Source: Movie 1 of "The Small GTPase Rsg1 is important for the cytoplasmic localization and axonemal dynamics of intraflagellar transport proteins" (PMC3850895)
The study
The authors use antisense morpholinos to knock down the small GTPase Rsg1, a binding partner of the planar cell polarity protein Fuz, in multiciliated cells of the Xenopus laevis embryonic epidermis. They examine cilia, basal bodies and intraflagellar transport (IFT), the system that carries material along cilia.

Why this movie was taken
It is the control (no Rsg1 knockdown) for GFP-IFT20, for comparison with a knockdown movie. It shows axonemes (the shafts of the cilia) of a multiciliated cell in a live stage 26/27 embryo, mounted flank down in agarose. The single greyscale channel is GFP-IFT20, a tagged member of the IFT-B complex; brighter means more tagged protein. High-speed confocal imaging, one panel, 20 frames. The caption gives 0.5 s between frames (about 9.5 s in all) and playback at 5 frames per second. The clock at bottom right is tiny and hard to read. Scale bar 3 µm.

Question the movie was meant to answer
How is GFP-IFT20 distributed along the axonemes of a control cell, and how, if at all, does its signal change position over time?

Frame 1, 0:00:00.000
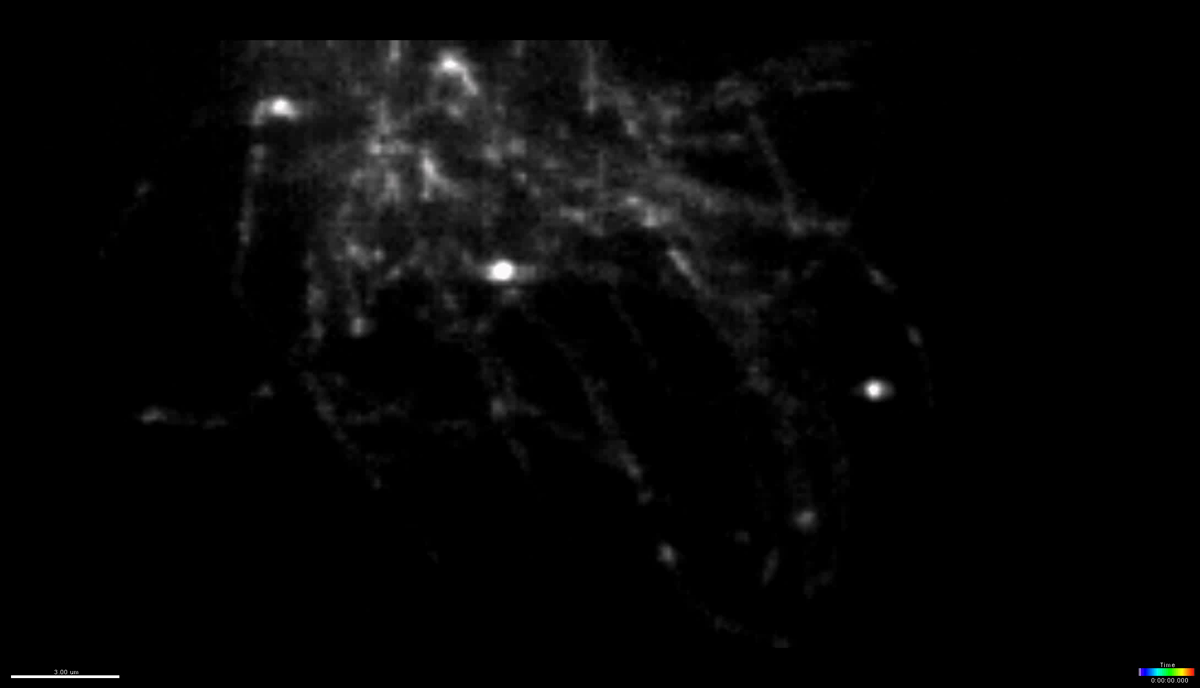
This multiciliated epidermal cell is maintaining dozens of motile cilia, each a microtubule axoneme growing from a basal body docked at the apical surface. Cilia make no protein of their own, so material must be carried in. From other work, kinesin-2 motors carry trains of IFT-A and IFT-B complexes to the tip, where they are remodelled and returned by dynein-2. IFT20 belongs to IFT-B, so GFP-IFT20 marks these trains. This control cell sets the normal pattern against which loss of Rsg1 can be judged: how IFT-B is distributed along axonemes, and whether it moves.

At the start, IFT20 has already entered the axonemes and is unevenly loaded. Long, curving cilia fan out from the crowded cell surface, each carrying faint, beaded signal with brighter foci at intervals, as expected of separate trains rather than a uniform coat. Overlapping cilia, and probably protein pooled near their bases, make the signal denser over the cell body. A few foci are far brighter, including one at the edge of this dense region and one out among the distal cilia. They could be large IFT accumulations, perhaps at tips, or axonemes seen end-on. One frame cannot show whether any focus is travelling, or in which direction.

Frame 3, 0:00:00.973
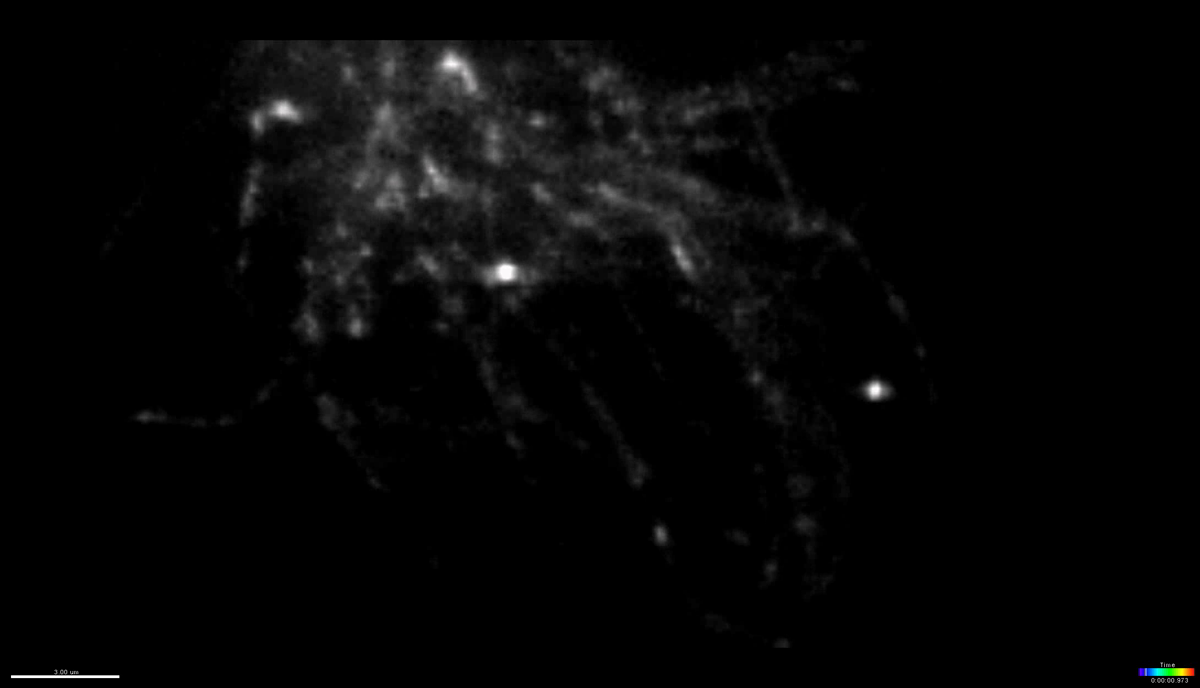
IFT trains are now travelling along these axonemes in both directions. On the cilium arching farthest to the side, two IFT20 foci shift away from the cell body over successive frames, by roughly 0.9 and 0.5 µm in about a second. On the long cilium that hooks at its far end, a focus moves about 0.6 µm back toward the cell. A second, fainter focus on that shaft seems to move tipward toward it, and they now appear as one spot, perhaps two trains passing.

The axonemes largely hold their course, so whole-cilium movement cannot easily explain these shifts. Steady progress at these speeds suits motor transport, known from other work: kinesin-2 outward, dynein-2 inward.

The brightest focus at the edge of the dense region and the one among the distal cilia barely move, so they are probably stalled or pooled IFT-B, or end-on axonemes, rather than moving trains. Within the crowded body, overlap prevents following individual trains.

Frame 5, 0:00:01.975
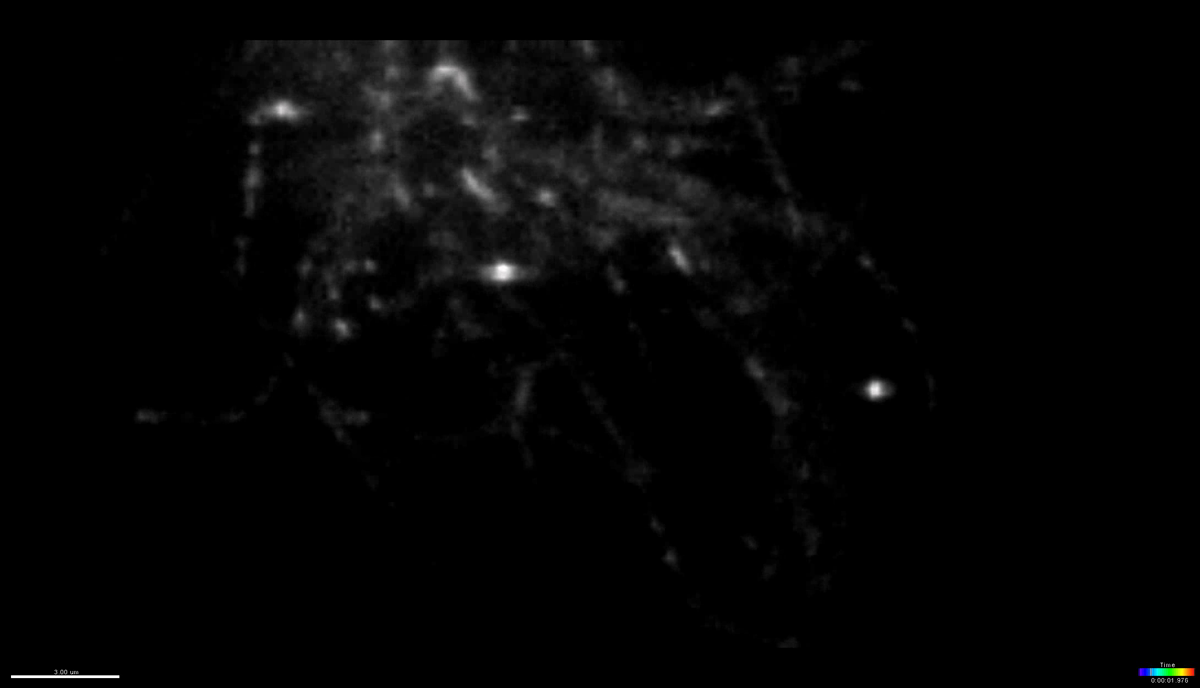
Bidirectional IFT continues, and the hooked cilium supports the earlier guess that two trains were passing. Its single IFT20 spot lengthens, then resolves into two foci about 1 µm apart, the tipward one having advanced roughly 0.7 µm and the other about 0.3 µm toward the cell. This suggests opposing trains share one axoneme without blocking each other. In *Chlamydomonas*, anterograde trains use the B-tubule and retrograde trains the A-tubule of each doublet, which avoids collisions (PMC11770126).

On the far side cilium, IFT20 foci probably keep moving outward, by about 0.6–1 µm, and another follows nearer the cell. A short bright segment where one axoneme leaves the crowded region has been there since the start and does not travel, so it looks like a local accumulation or overlap. On the faint axoneme beside it, a new focus appears at the edge of the crowd, perhaps a newly launched train.

The focus at the tip of the cilium reaching out on the opposite flank stays put, consistent with IFT-B pooled there for turnaround. The two brightest foci remain stationary. Below the dense region, one axoneme changes course, so its signal shift cannot be read as transport.

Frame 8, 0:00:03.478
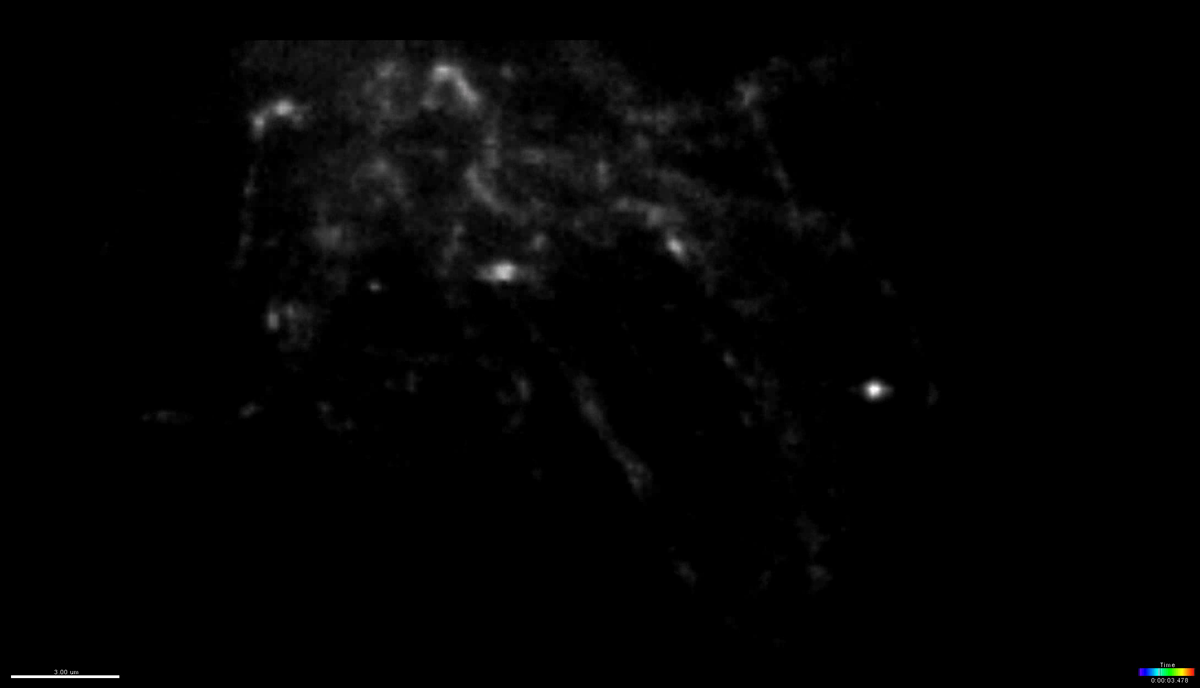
IFT stays bidirectional, and the two trains that probably passed on the hooked cilium keep separating. The cellward IFT20 focus travels about another 1.3 µm before merging with signal lower on the shaft, while the tipward one lingers, then advances roughly 0.5 µm, so transport is not perfectly steady. Closer to the cell, that axoneme gains a bright stretch about 3 µm long. This could be several trains loaded close together, or the shaft coming into focus.

On the far side cilium, one focus moves outward about 0.9 µm in 1.5 s behind the earlier pair, suggesting repeated loading from the base. The outermost focus slows to about 0.4 µm as it nears the visible end, possibly because its train is reaching the tip.

On the opposite flank, the focus at the cilium tip draws out and its peak shifts about 0.6 µm cellward, the first sign that IFT-B may be leaving that pool on a retrograde train.

The short bright segment has not moved outward. On the faint axoneme beside it, the new focus dims after a short outward step, so a launch there stays uncertain. Elsewhere, several axonemes dim or shift, partly because cilia leave the focal plane.

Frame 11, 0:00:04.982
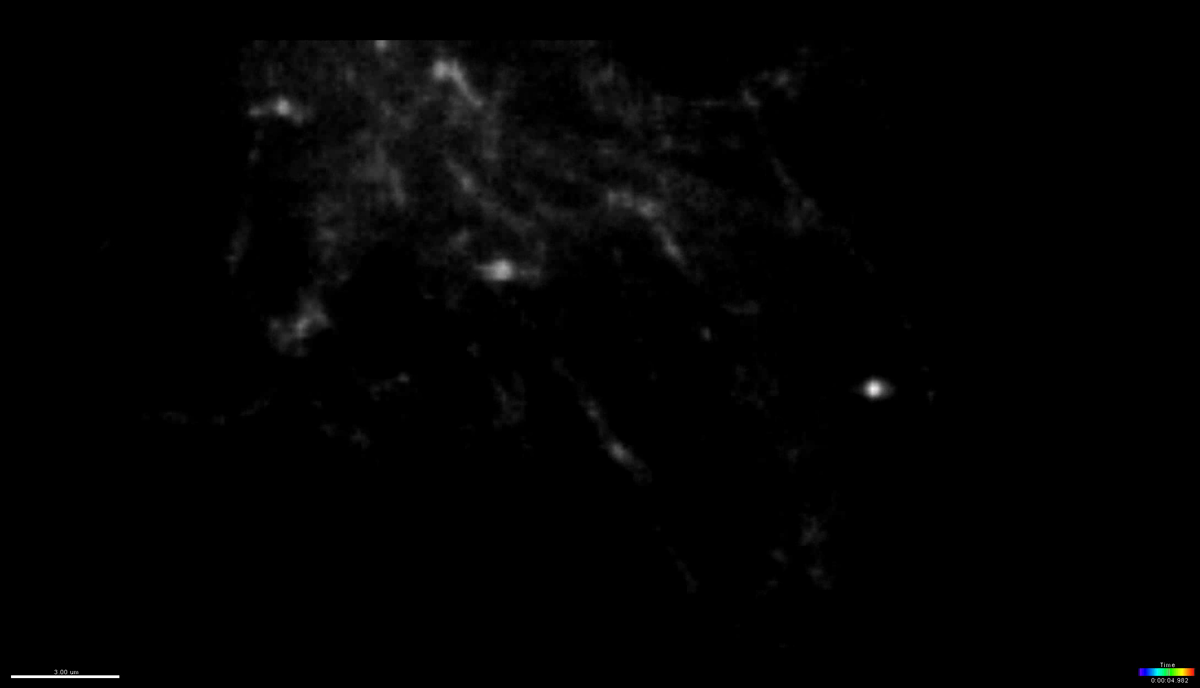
Retrograde IFT is the clearest transport in this interval. On the hooked cilium, an IFT20 focus stands out at the far end of the bright stretch and moves about 1 µm cellward in 1.5 s. Its place and pace continue those of the cellward train that had just merged there, so it is probably the same train passing through. A separate focus, beyond the short bright segment, returns about 0.9 µm at a similar speed, as expected if dynein-2 is recycling IFT-B to the base.

On the opposite flank, the tip focus moves about 0.6 µm down its axoneme, mostly in the first half second, while the shaft holds its course and only faint beads stay at the end. This looks more like a retrograde train leaving the tip pool than the cilium tilting out of focus.

Outbound traffic is harder to see. Nearer the tip of the hooked cilium, the outbound signal creeps tipward but dims and cannot be followed securely. On the axoneme running down beside the crowd on the opposite flank, foci advance roughly 0.5 µm, apparently tipward.

The short bright segment never advances, and the two brightest foci stay fixed. At the edge of the dense region, signal regroups into a bent patch, more likely shifting or overlapping cilia than transport.

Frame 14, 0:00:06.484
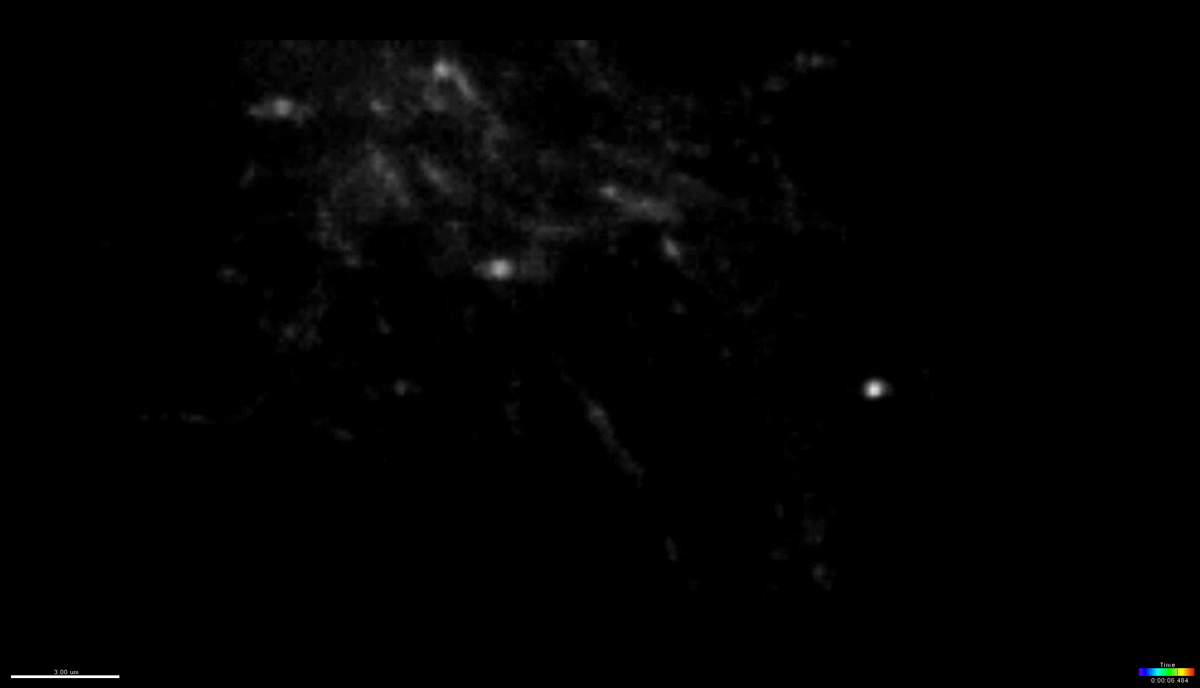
Retrograde IFT continues on at least two axonemes, so the cell keeps bringing IFT-B back from the distal cilium. On the hooked cilium, the IFT20 focus barely shifts at first, then its signal spreads and its peak moves cellward, about 1.2 µm in all over 1.5 s. The shaft holds its course, which favours dynein-2-driven transport over ciliary bending; the unsteady pace could reflect a pause or overlap with other signal in the stretch. Beyond the short bright segment, the returning focus advances more evenly, by about 1 µm, and a fainter one lies farther out, perhaps a following train. On the opposite flank, the focus that left the cilium tip creeps about another 0.4 µm cellward.

Anterograde IFT has probably not stopped. On the axoneme beside the crowd on that flank, a focus moves about 0.5–0.6 µm away from the bright patch at its upper end before slowing. This is outward if, as seems likely, the base lies at that brighter end.

The short bright segment stays put as it separates from the neighbouring band of signal, and the two brightest foci also remain fixed. Signal falls over the cell body as well as along the axonemes, so much of the dimming is probably bleaching, and it does not show that IFT20 has left any cilium.

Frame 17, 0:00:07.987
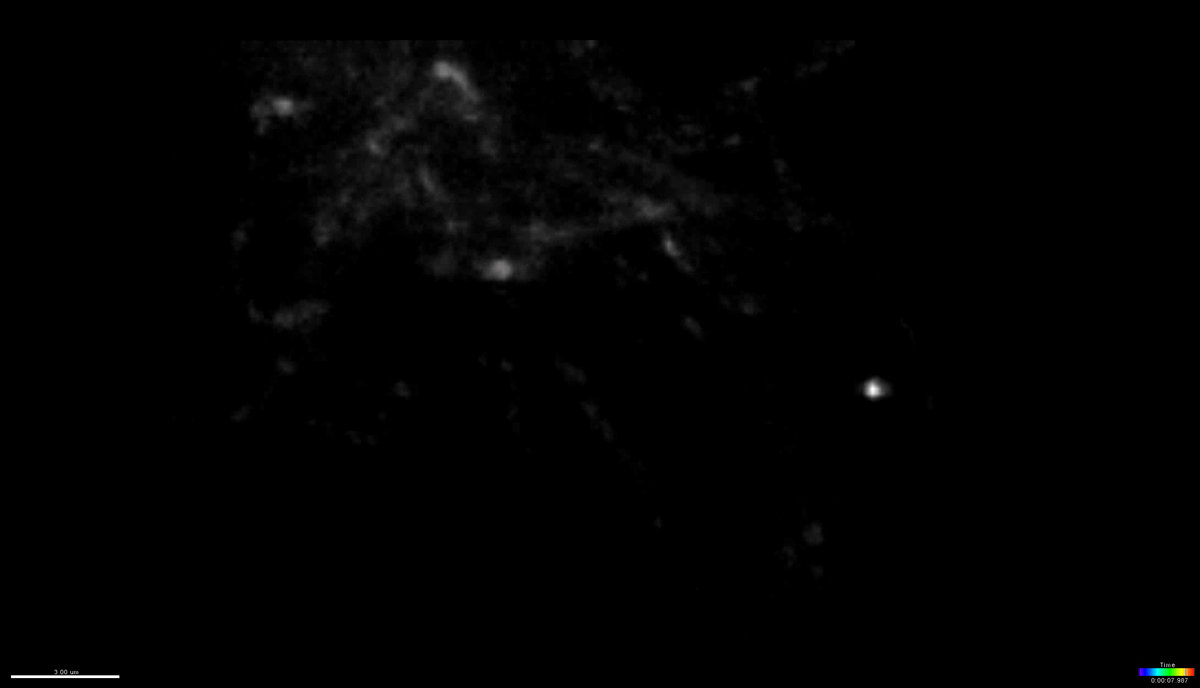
Retrograde IFT now shows on at least two axonemes, and the hooked cilium carries it at two levels. Its leading IFT20 focus moves cellward by about 1.4 µm in 1.5 s, more evenly than before, and a dim gap opens behind it. The beads it leaves on the shaft do not follow it, so the long bright stretch probably held slow or stationary signal through which this train passed. Nearer the tip, a faint focus also returns by about 1 µm, consistent with dynein-2 bringing IFT-B home in successive trains.

On the opposite flank, the focus that left the cilium tip accelerates and travels about 1.2 µm cellward, while the distal shaft behind it empties. Earlier it had crept, so retrograde trains here can linger before moving off. A curved patch lies above it where several cilia overlap; that patch is more likely cilia shifting through focus than IFT20 being redistributed.

Beyond the short bright segment, a focus now lies about 1.2 µm cellward of the fainter following signal noted earlier. It takes up intermediate positions on the way, so it is probably that train returning. The segment itself and the two brightest foci stay fixed, so they still look like local accumulations or end-on axonemes.

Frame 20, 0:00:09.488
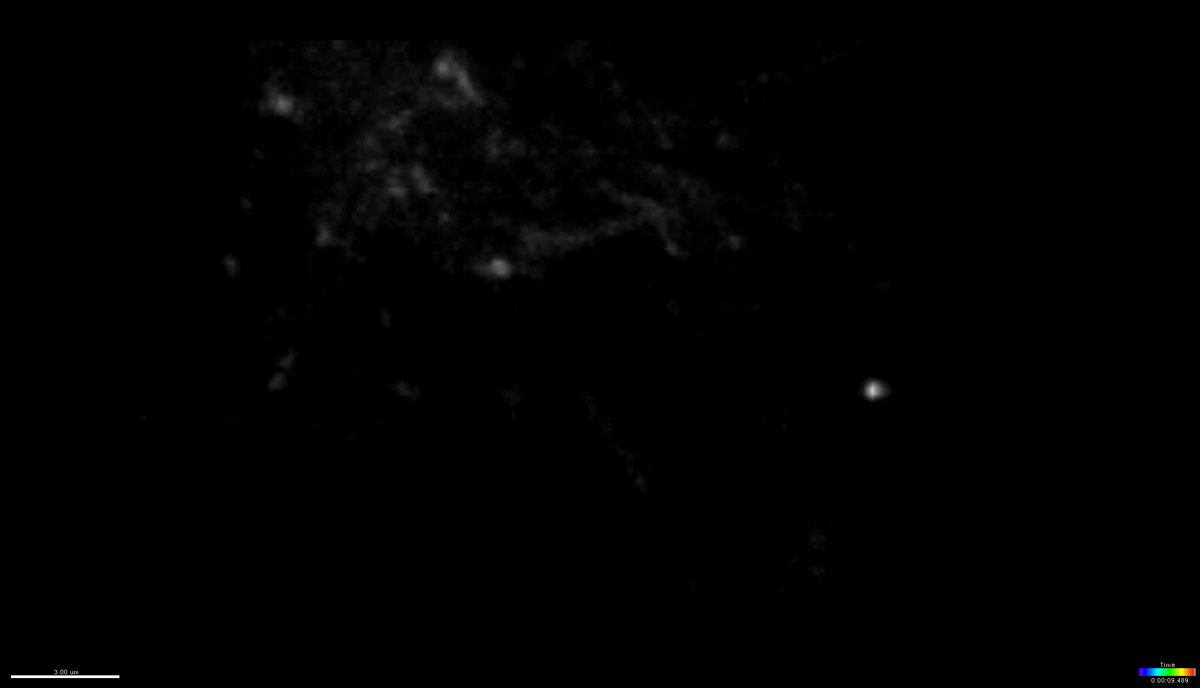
Retrograde IFT is still the clearest transport as the movie ends. On the hooked cilium, the IFT20 focus returning from nearer the tip continues cellward by about 1.2 µm in 1.5 s, until it reaches beads still on the shaft. The earlier leading focus fades before its arrival at the base can be seen. On the opposite flank, the train that left the cilium tip moves about another 1.4 µm cellward and closes on a nearly stationary focus. Its pace matches the previous interval, so it is probably the same train nearing a paused one, although the nearby curved patch vanishes and some cilia there are moving.

On the axoneme beside the crowd on that flank, a focus shifts roughly 1 µm away from the bright patch in the last second, perhaps an outbound train, though the signal is faint.

The short segment now appears continuous with the neighbouring band, which favours overlapping cilia over a discrete accumulation. The two brightest foci never travel. Overall, this control cell carries IFT-B as discrete trains both outward and inward, at roughly 0.5–1 µm/s, alongside stationary pools. The late scarcity of outbound trains probably reflects dimming and focus, not halted anterograde transport.

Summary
This multiciliated cell supplies its axonemes by IFT, with GFP-IFT20 reporting IFT-B trains. At 0 s IFT20 already lies along long axonemes as faint beads with brighter foci. From 0 to about 1 s, foci on the far side cilium move outward by 0.5–0.9 µm, while one on the hooked cilium moves cellward. By 2 s the hooked cilium's merged spot has become two separating foci, probably trains that passed each other. The cellward one can then be followed, through a bright stretch that forms on the shaft, until about 8.5 s: over 6 µm in all at a mean of about 0.75 µm/s. A second focus returns along the same cilium from about 6.5 s at a similar speed. On the opposite flank, a focus held at a cilium tip begins to leave at about 2.5–3.5 s, creeps, then runs cellward at about 0.9 µm/s from 6.5 s to the end. By 9.5 s total signal has fallen to about a fifth, over the cell body as well as the cilia, so mostly through bleaching; late outbound traffic is hard to judge. A few bright foci never travel. From other work, kinesin-2 drives outward and dynein-2 inward transport; the movie shows direction, not motors.

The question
In this control cell, GFP-IFT20 is distributed unevenly along the axonemes, as discrete foci over fainter beaded signal, and many of these foci change position. Outward movement is best seen from 0 to 3.5 s on the far side cilium. Cellward movement is best seen from 0 to 8.5 s on the hooked cilium and from 3.5 s on the opposite flank. Sustained tracks average roughly 0.5–0.9 µm/s, with slower spells, while a few foci stay fixed throughout. The movie answers clearly for distribution and for the presence of movement in both directions, but only partly for speed, train frequency and the balance of directions, because few trains can be tracked, some identities are uncertain at 0.5 s intervals, and signal fades. It cannot show what Rsg1 does without the knockdown.

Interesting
First, opposing trains may pass on one axoneme: two foci on the hooked cilium merge near 1 s and separate by 2 s. Fairly good confidence, since the cellward track continues at a similar overall pace, and in *Chlamydomonas* trains rarely reverse before the tip (PMC5662288). Collision and reversal is not excluded, as brightness does not identify which focus is which. Faster imaging with single-train photobleaching or photoconversion would distinguish these.

Second, the bright focus among the distal cilia stays fixed and outlasts most axonemal signal. It could be IFT-B that exchanges little with moving trains, an end-on cilium, or shed ciliary material; the immobility is certain, the cause is not. Fixed signal over the cell body has a further candidate, since in mammalian cells IFT20 also sits at the Golgi (PMC2602600). Z-stacks with membrane, tubulin and Golgi markers would identify them, and FRAP would measure exchange.

Third, the main axonemes largely hold their course for seconds, although such cilia normally beat many times per second. IFT may therefore run without beating, but mounting may have restrained them; moderate confidence. High-speed imaging of free and mounted embryos, and of dynein-arm-deficient cilia, would test whether beating affects train speed.

